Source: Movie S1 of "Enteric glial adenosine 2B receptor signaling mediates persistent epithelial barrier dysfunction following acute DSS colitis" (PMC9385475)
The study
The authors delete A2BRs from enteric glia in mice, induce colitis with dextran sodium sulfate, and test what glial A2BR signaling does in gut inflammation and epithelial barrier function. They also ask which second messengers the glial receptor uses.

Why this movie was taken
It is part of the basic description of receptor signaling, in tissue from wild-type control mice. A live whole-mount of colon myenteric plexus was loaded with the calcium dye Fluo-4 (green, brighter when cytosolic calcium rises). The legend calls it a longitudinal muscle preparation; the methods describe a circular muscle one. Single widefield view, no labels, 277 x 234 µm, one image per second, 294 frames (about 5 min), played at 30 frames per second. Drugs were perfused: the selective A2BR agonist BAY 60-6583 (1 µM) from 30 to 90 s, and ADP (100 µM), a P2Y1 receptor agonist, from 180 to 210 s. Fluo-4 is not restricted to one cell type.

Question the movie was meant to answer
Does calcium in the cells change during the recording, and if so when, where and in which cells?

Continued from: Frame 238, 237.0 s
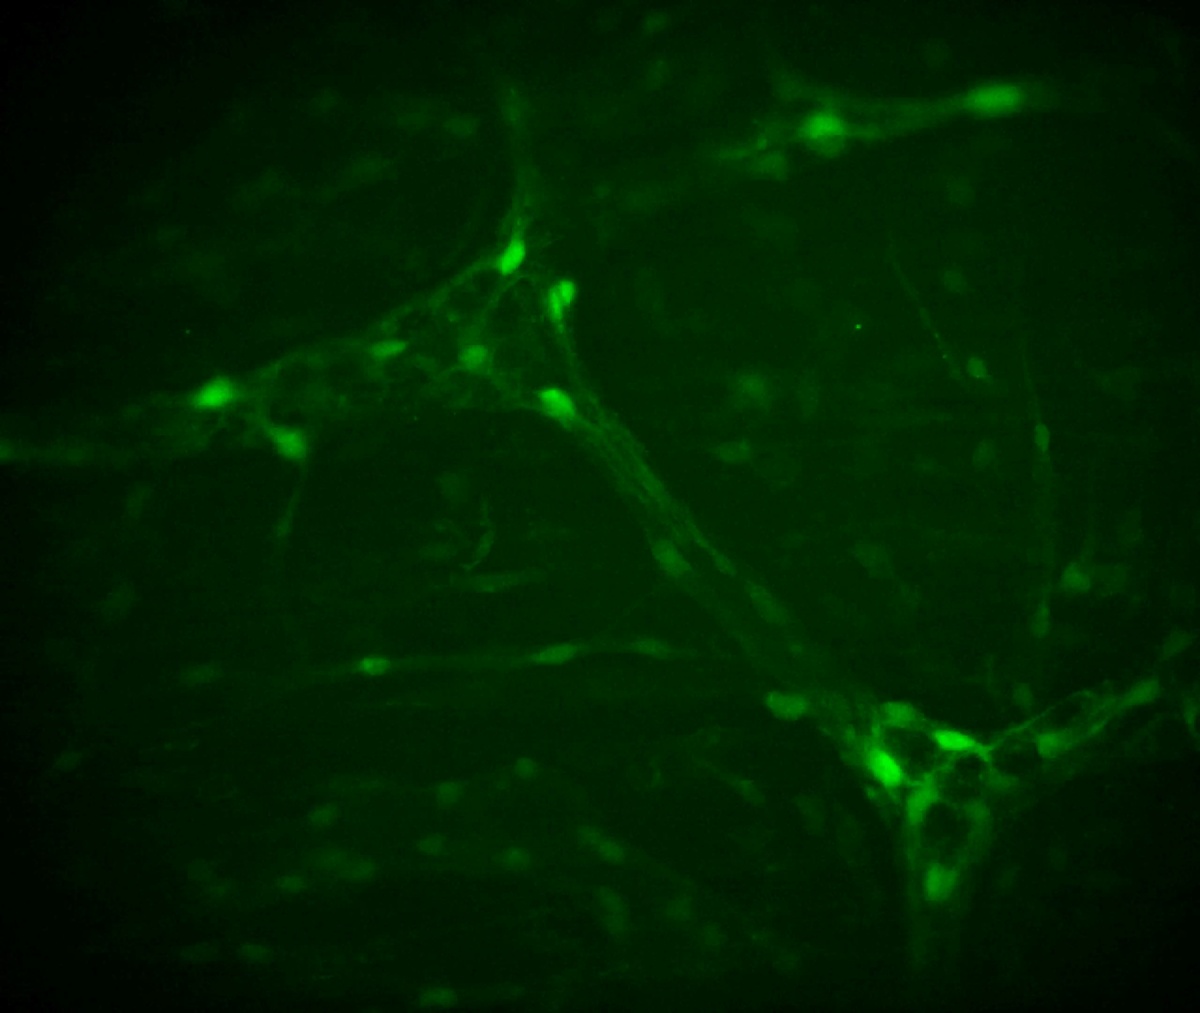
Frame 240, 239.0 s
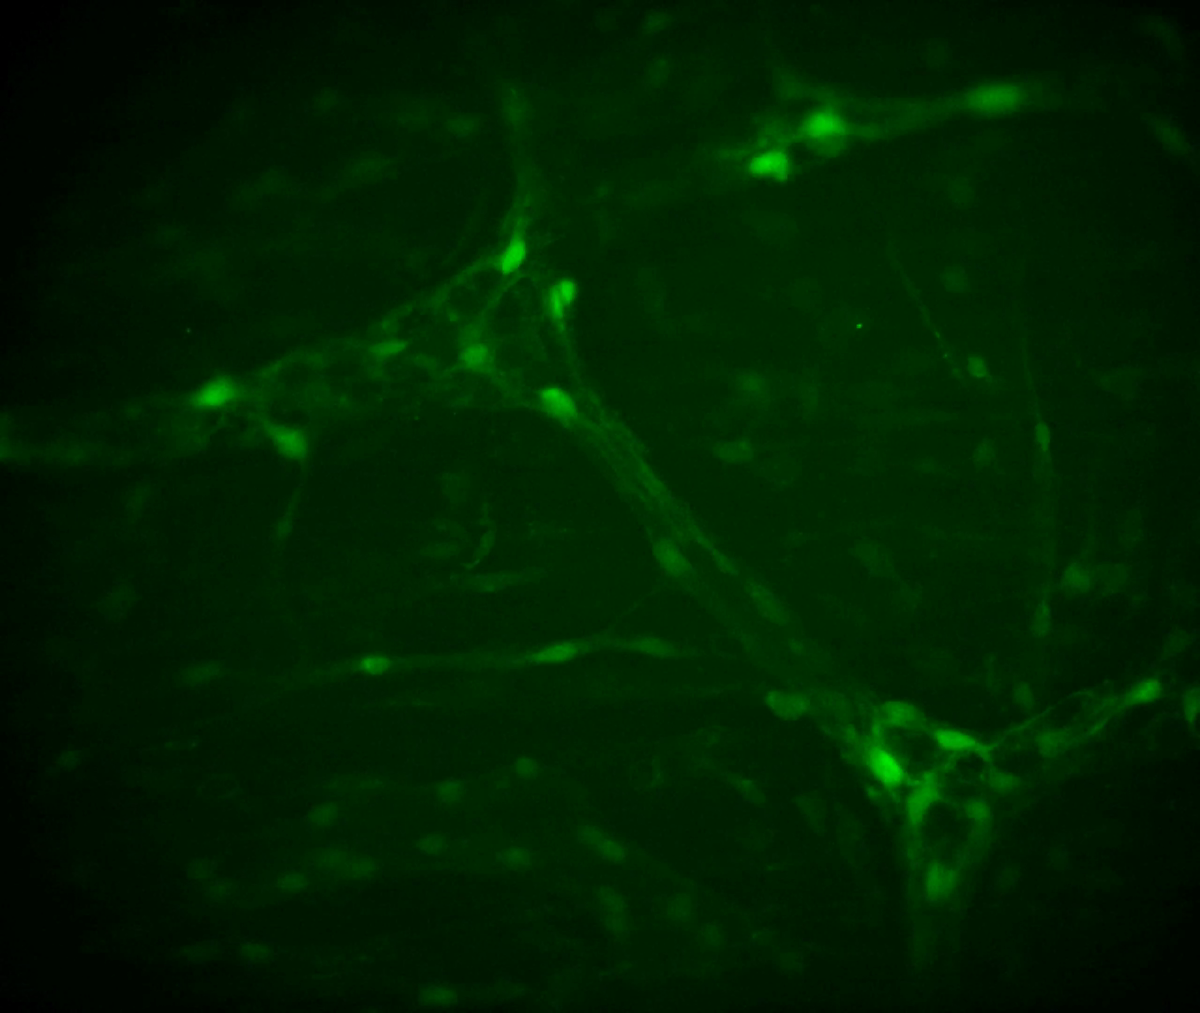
Calcium recruitment is now almost confined to the outer strands, while the ganglion cores plateau or begin to recover. On the upper far strand, a cell that was only faint at 237 s rises modestly at 238 s and jumps by 239 s, about 15 µm from a neighbour that had already fired. On the lower cluster's side strand, the outer cell brightens further and a body beyond it rises, while the cell nearer the cluster fades. Faint bodies over the muscle near the upper strand's outer end light up again, as they did at 224-225 s.

The side-strand order, inner cell falling as outer ones rise, suits outward spread between probable interganglionic glia, through connexin-43 or released ATP. The upper far strand fits local spread too: its middle stretch rose first, at about 235 s, then the cells on either side at 236-237 s, and now the cell at one end. Yet the scattered muscle-layer bodies have no visible link, so bath purine with different response delays remains plausible for them.

The isolated muscle-layer cell is already dimming. Mid-tract bodies still do not respond, but the middle spindle cell of the long lower strand has begun a small rise since 238 s.

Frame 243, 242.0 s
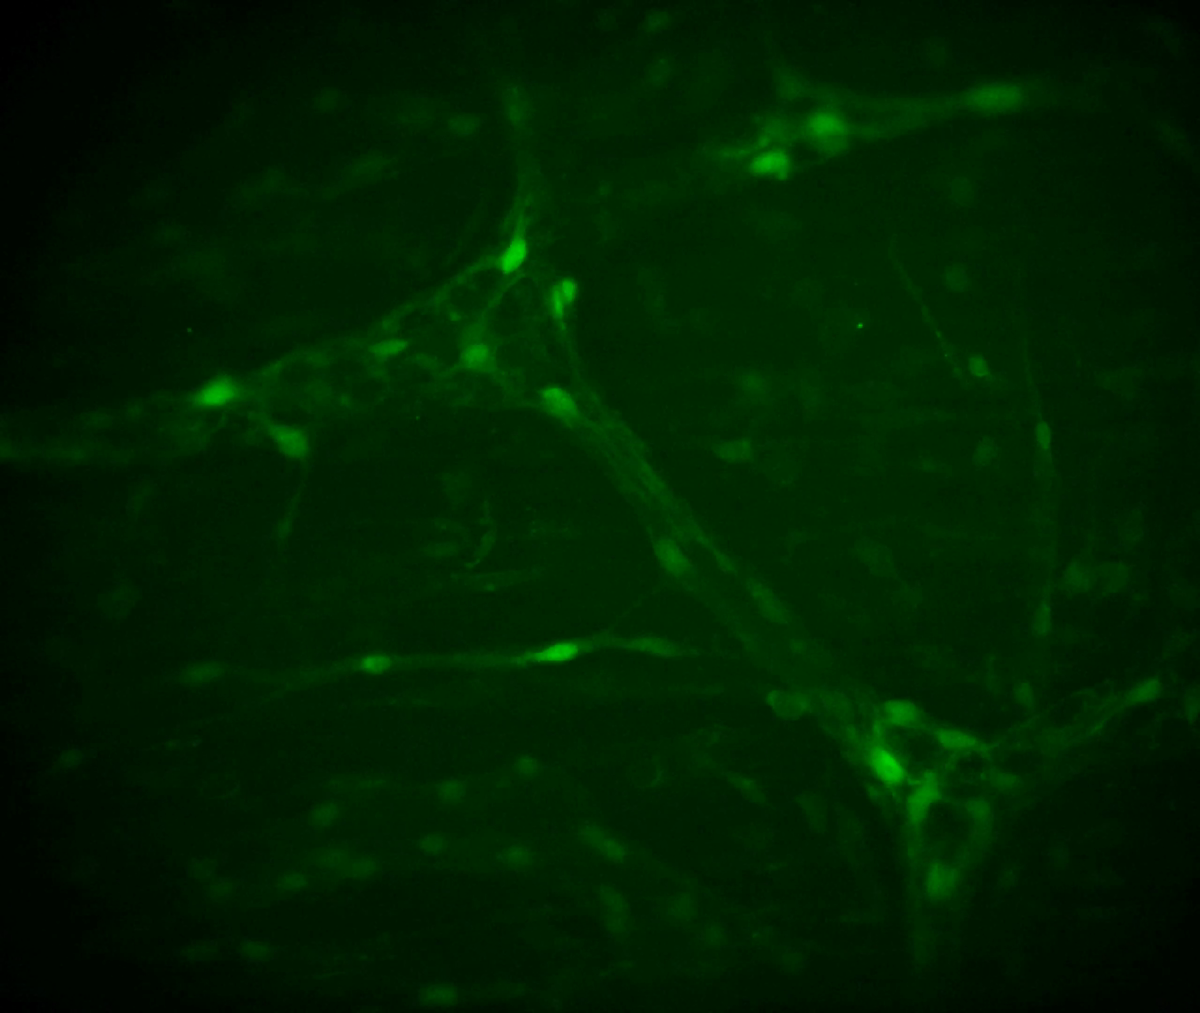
Calcium now rises strongly in the middle spindle cell of the long lower strand, while much of the earlier wave of activity recovers. After its small start at 238-239 s, its Fluo-4 nearly doubles within about 2 s and has almost levelled off by 241-242 s. The strand also looks slightly sharper as the tissue slides, but the spindle cells on either side do not brighten comparably, so refocusing alone cannot explain it.

The spindle neighbour nearer the tract stays quiet, as does the mid-tract body that a fine process appears to join to this strand. A simple cell-to-cell relay from the clusters is therefore less likely than late purine arrival or a slower approach to the IP3 threshold. The cell could be a glial cell along a fine nerve strand or an interstitial cell.

Calcium falls clearly in the lower cluster's side strand and more modestly in the upper far strand, probably through reuptake and extrusion. The upper cluster declines less, suggesting more sustained signalling there.

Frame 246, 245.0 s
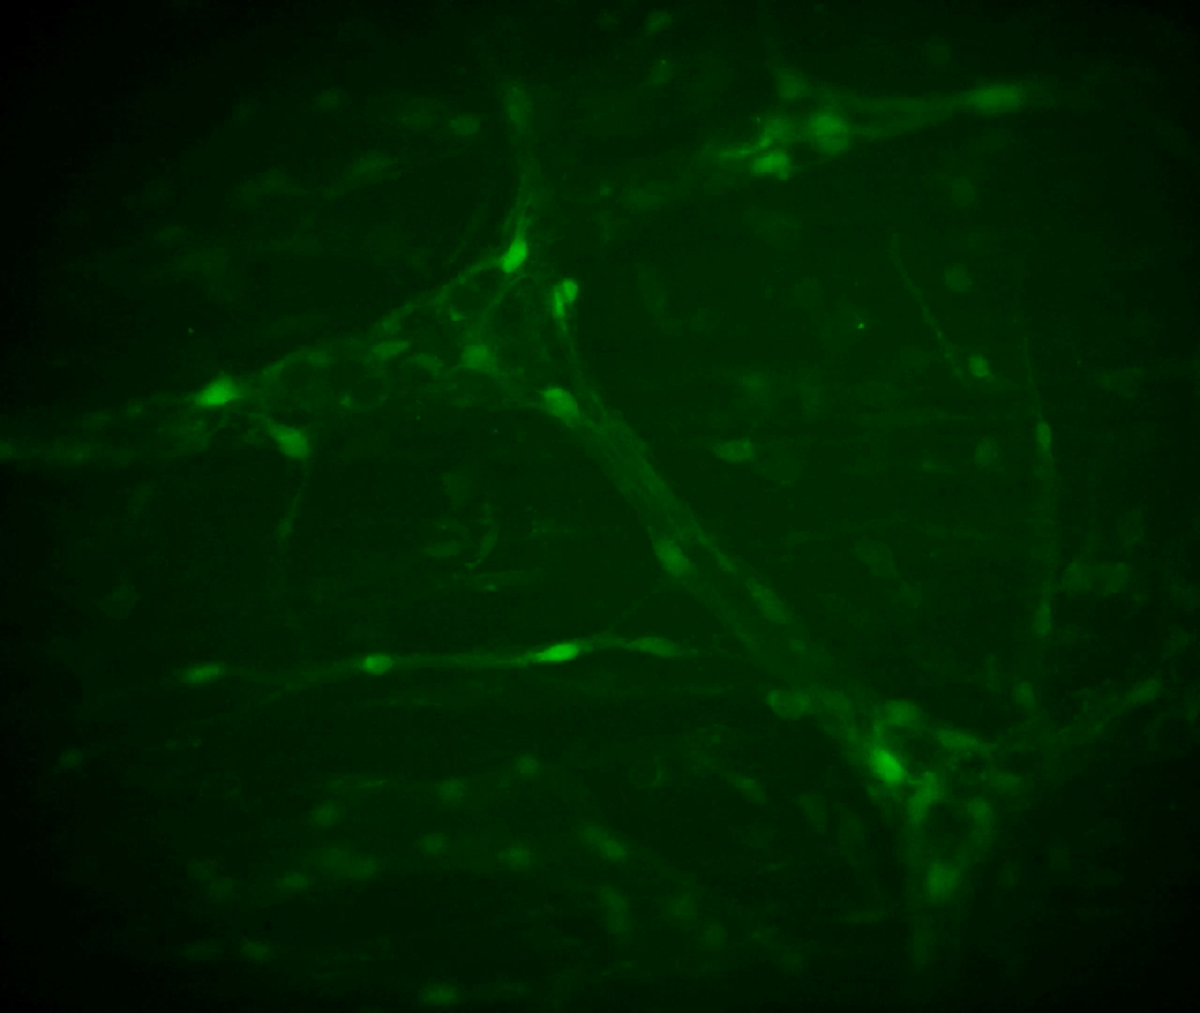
Calcium now rises in the outermost spindle cell of the long lower strand, while most earlier responders recover. This cell, the farthest from the tract, is dim at 242-243 s and climbs to a clearly raised level by 245 s. It also looks slightly sharper, so refocusing may add to the rise. It follows the middle responding cell by about 4 s over roughly 80 µm. A signal relayed along the strand would be fast enough, but the brightest spindle cell of the strand lies between the two and stays flat. A relay through cell bodies is therefore unlikely, unless it bypasses that cell in fine processes; separate, delayed responses to lingering purine fit better. That intervening cell was as bright before any drug, so its brightness is probably dye loading or high resting calcium, not a response. One isolated body over the muscle also brightens modestly.

Recovery is uneven. In the lower cluster, two cells bordering the upper dark space and the side strand fade markedly, but one neighbouring cell stays bright despite some dimming. The upper far strand also declines, while several upper-cluster cells hold their calcium. Cells probably differ in P2Y1 signalling, calcium reuptake or store-operated entry, though Fluo-4 cannot distinguish these.

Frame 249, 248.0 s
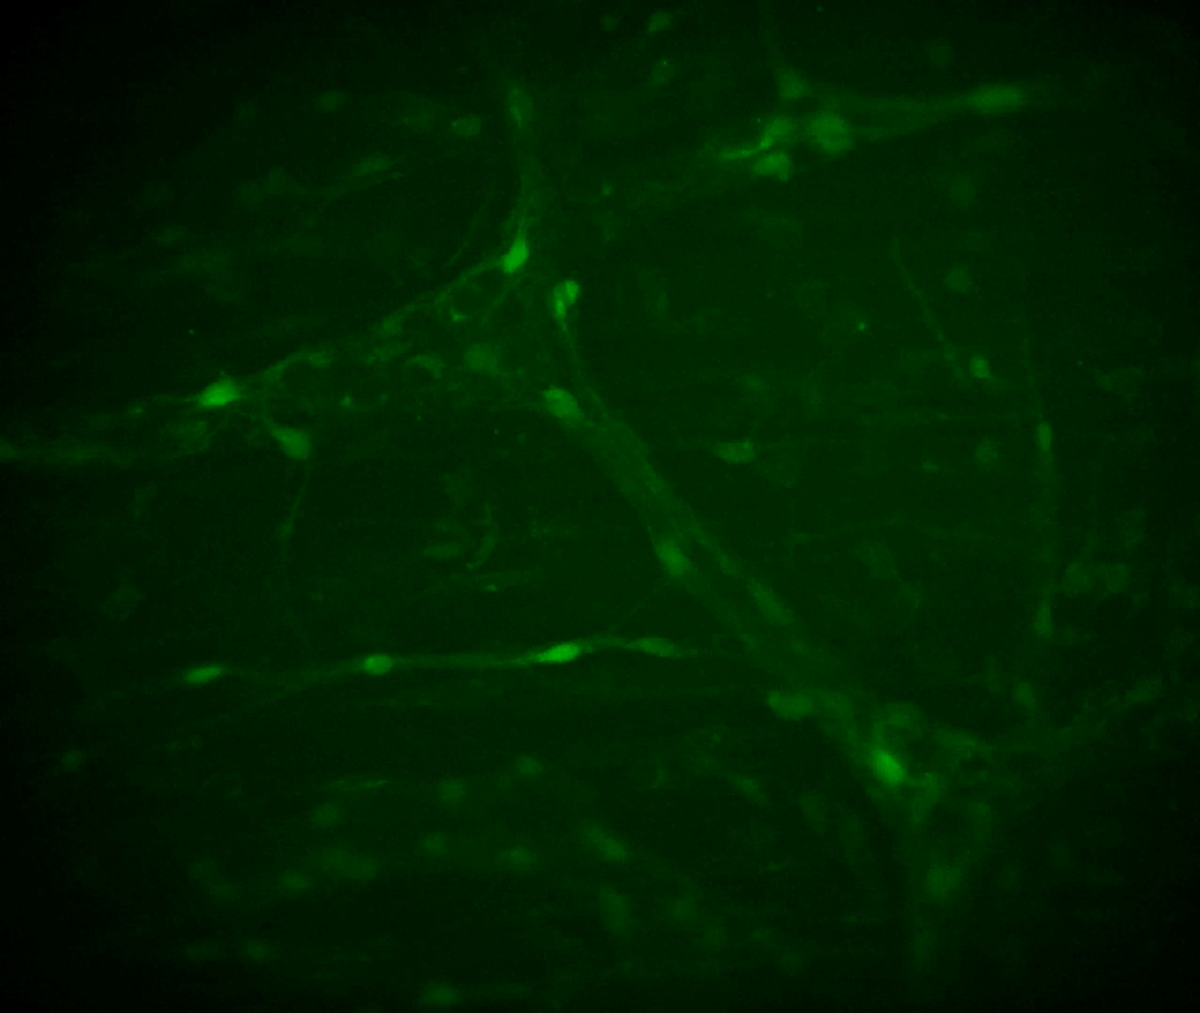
The plexus is now mainly clearing calcium, and no new group of cells is clearly recruited. Decline is strongest in the lower cluster: the cells and branches around its dark spaces and along its side strand fade steadily from 245 to 248 s. Its brightest cell loses some signal but stays well above its neighbours. In the upper cluster, several inner cells dim further while the outer-end cell and the one at the base of the far strand hold most of their Fluo-4 signal. Pumping into the endoplasmic reticulum and out of the cell probably now exceeds release as ADP washes out or is degraded. Cells that stay high may have continuing IP3 signalling or calcium entry.

The outer and middle spindle cells of the long lower strand remain raised, consistent with their later start. The rounded cell where the tract meets the lower cluster brightens slightly, too little to call a third spike. Mid-tract bodies still show no response, so nothing here supports a wave bridging the clusters.

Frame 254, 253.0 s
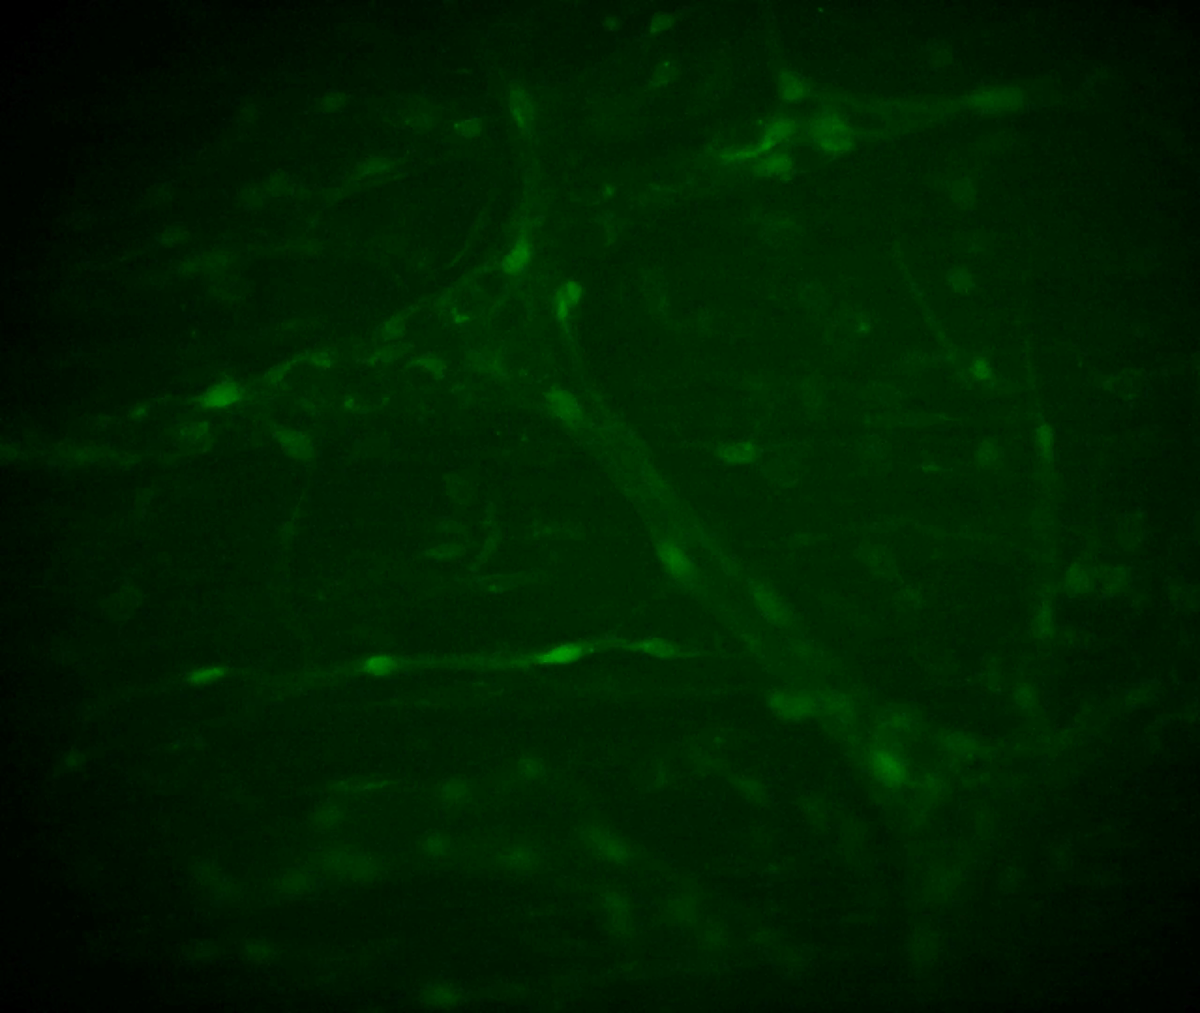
The upper cluster is now clearing calcium too, several seconds behind the lower one. Its outer-end cell, the cell at the base of the far strand, the paired bodies by the tract and the cell trailing a thin process below the cluster all lose Fluo-4 signal gradually from 248 to 253 s. Crescent-shaped probable glia remain crisp around the dark spaces, so general blurring cannot explain the fall, although a slight focus change may contribute. The prolonged signals I noted in this cluster now look more like slow recovery than a maintained plateau, with reuptake and extrusion probably overtaking weakening release or entry.

The lower cluster fades further, including its brightest cell, and the rounded cell at its tract edge produces no third spike. The spindle cells of the long lower strand stay comparatively bright. That fits the late starts of the outer and middle cells, but cell-specific clearance or lingering purine could also contribute. No new group is recruited, so the response is ending with staggered recoveries, much as it began with staggered starts.

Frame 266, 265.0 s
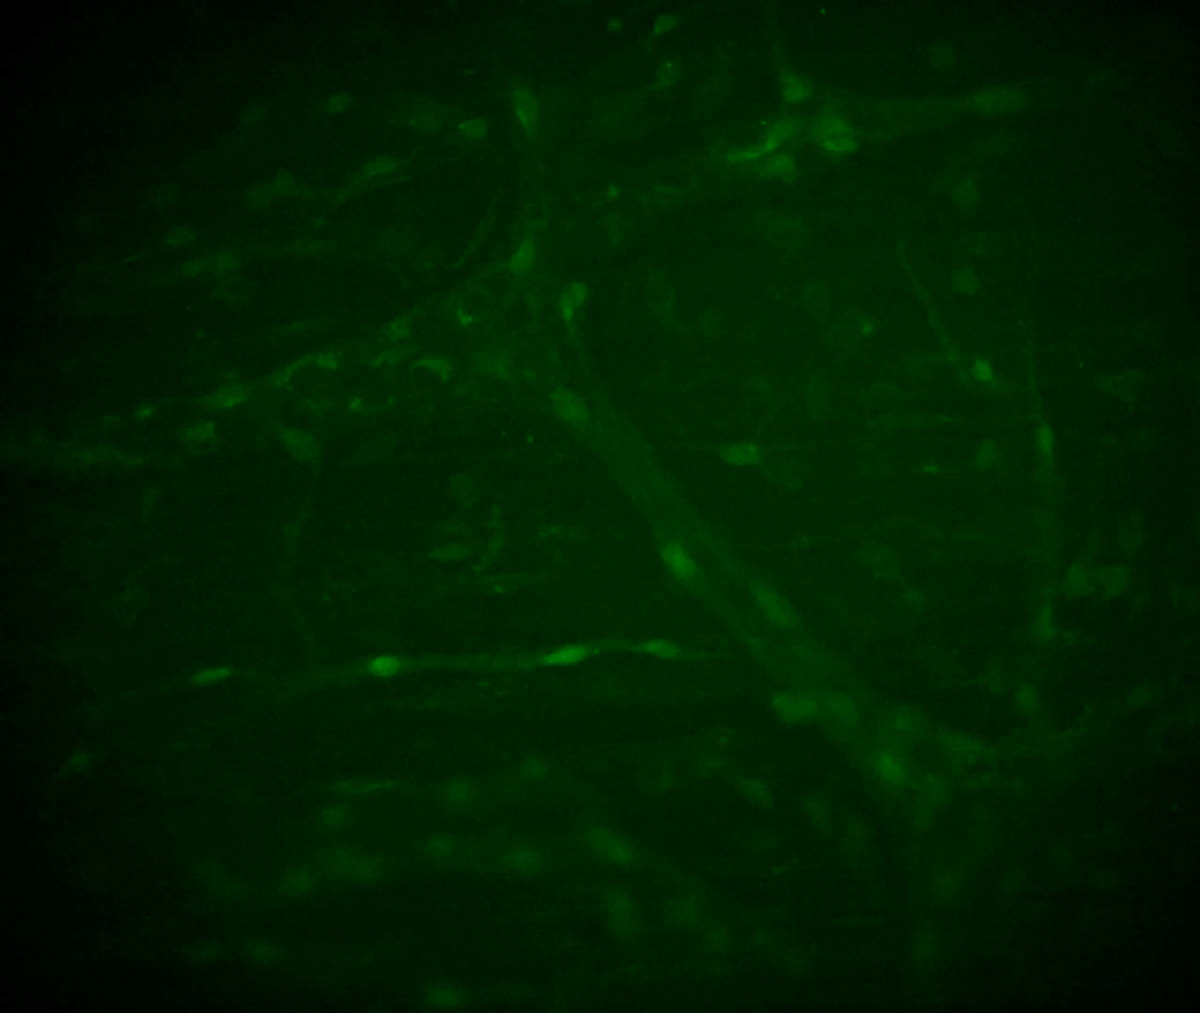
The upper cluster now clears most of its remaining raised calcium, so the ADP-phase response is drawing to a close. The outer-end cell falls fastest, losing most of its excess Fluo-4 signal between 253 and about 259 s and then levelling off. The cell at the base of the far strand and the one at the tract junction, already closer to rest, fade more gradually. The crescent-shaped probable glia stay crisp, so defocus cannot explain these falls. As IP3 declines, calcium pumping into the endoplasmic reticulum and out of the cells probably outpaces release and entry. The lower cluster's brightest cell also dims back to about its resting level, with no new recruitment in the plexus.

On the long lower strand, the two late responders, middle and outermost, fade together; each keeps roughly a third of its peak rise. Their late starts are therefore enough to explain why they are still raised. The steady bright cell between them never responded.

The muscle layer is meanwhile deforming. Cells at the two ends of the field move closer along the muscle striations, by almost 1% of their separation since the ADP response began. This fits a slow, weak contraction, although relaxing tension in the pinned tissue could look the same. Mid-tract bodies stay near their usual level, showing no delayed wave between clusters.

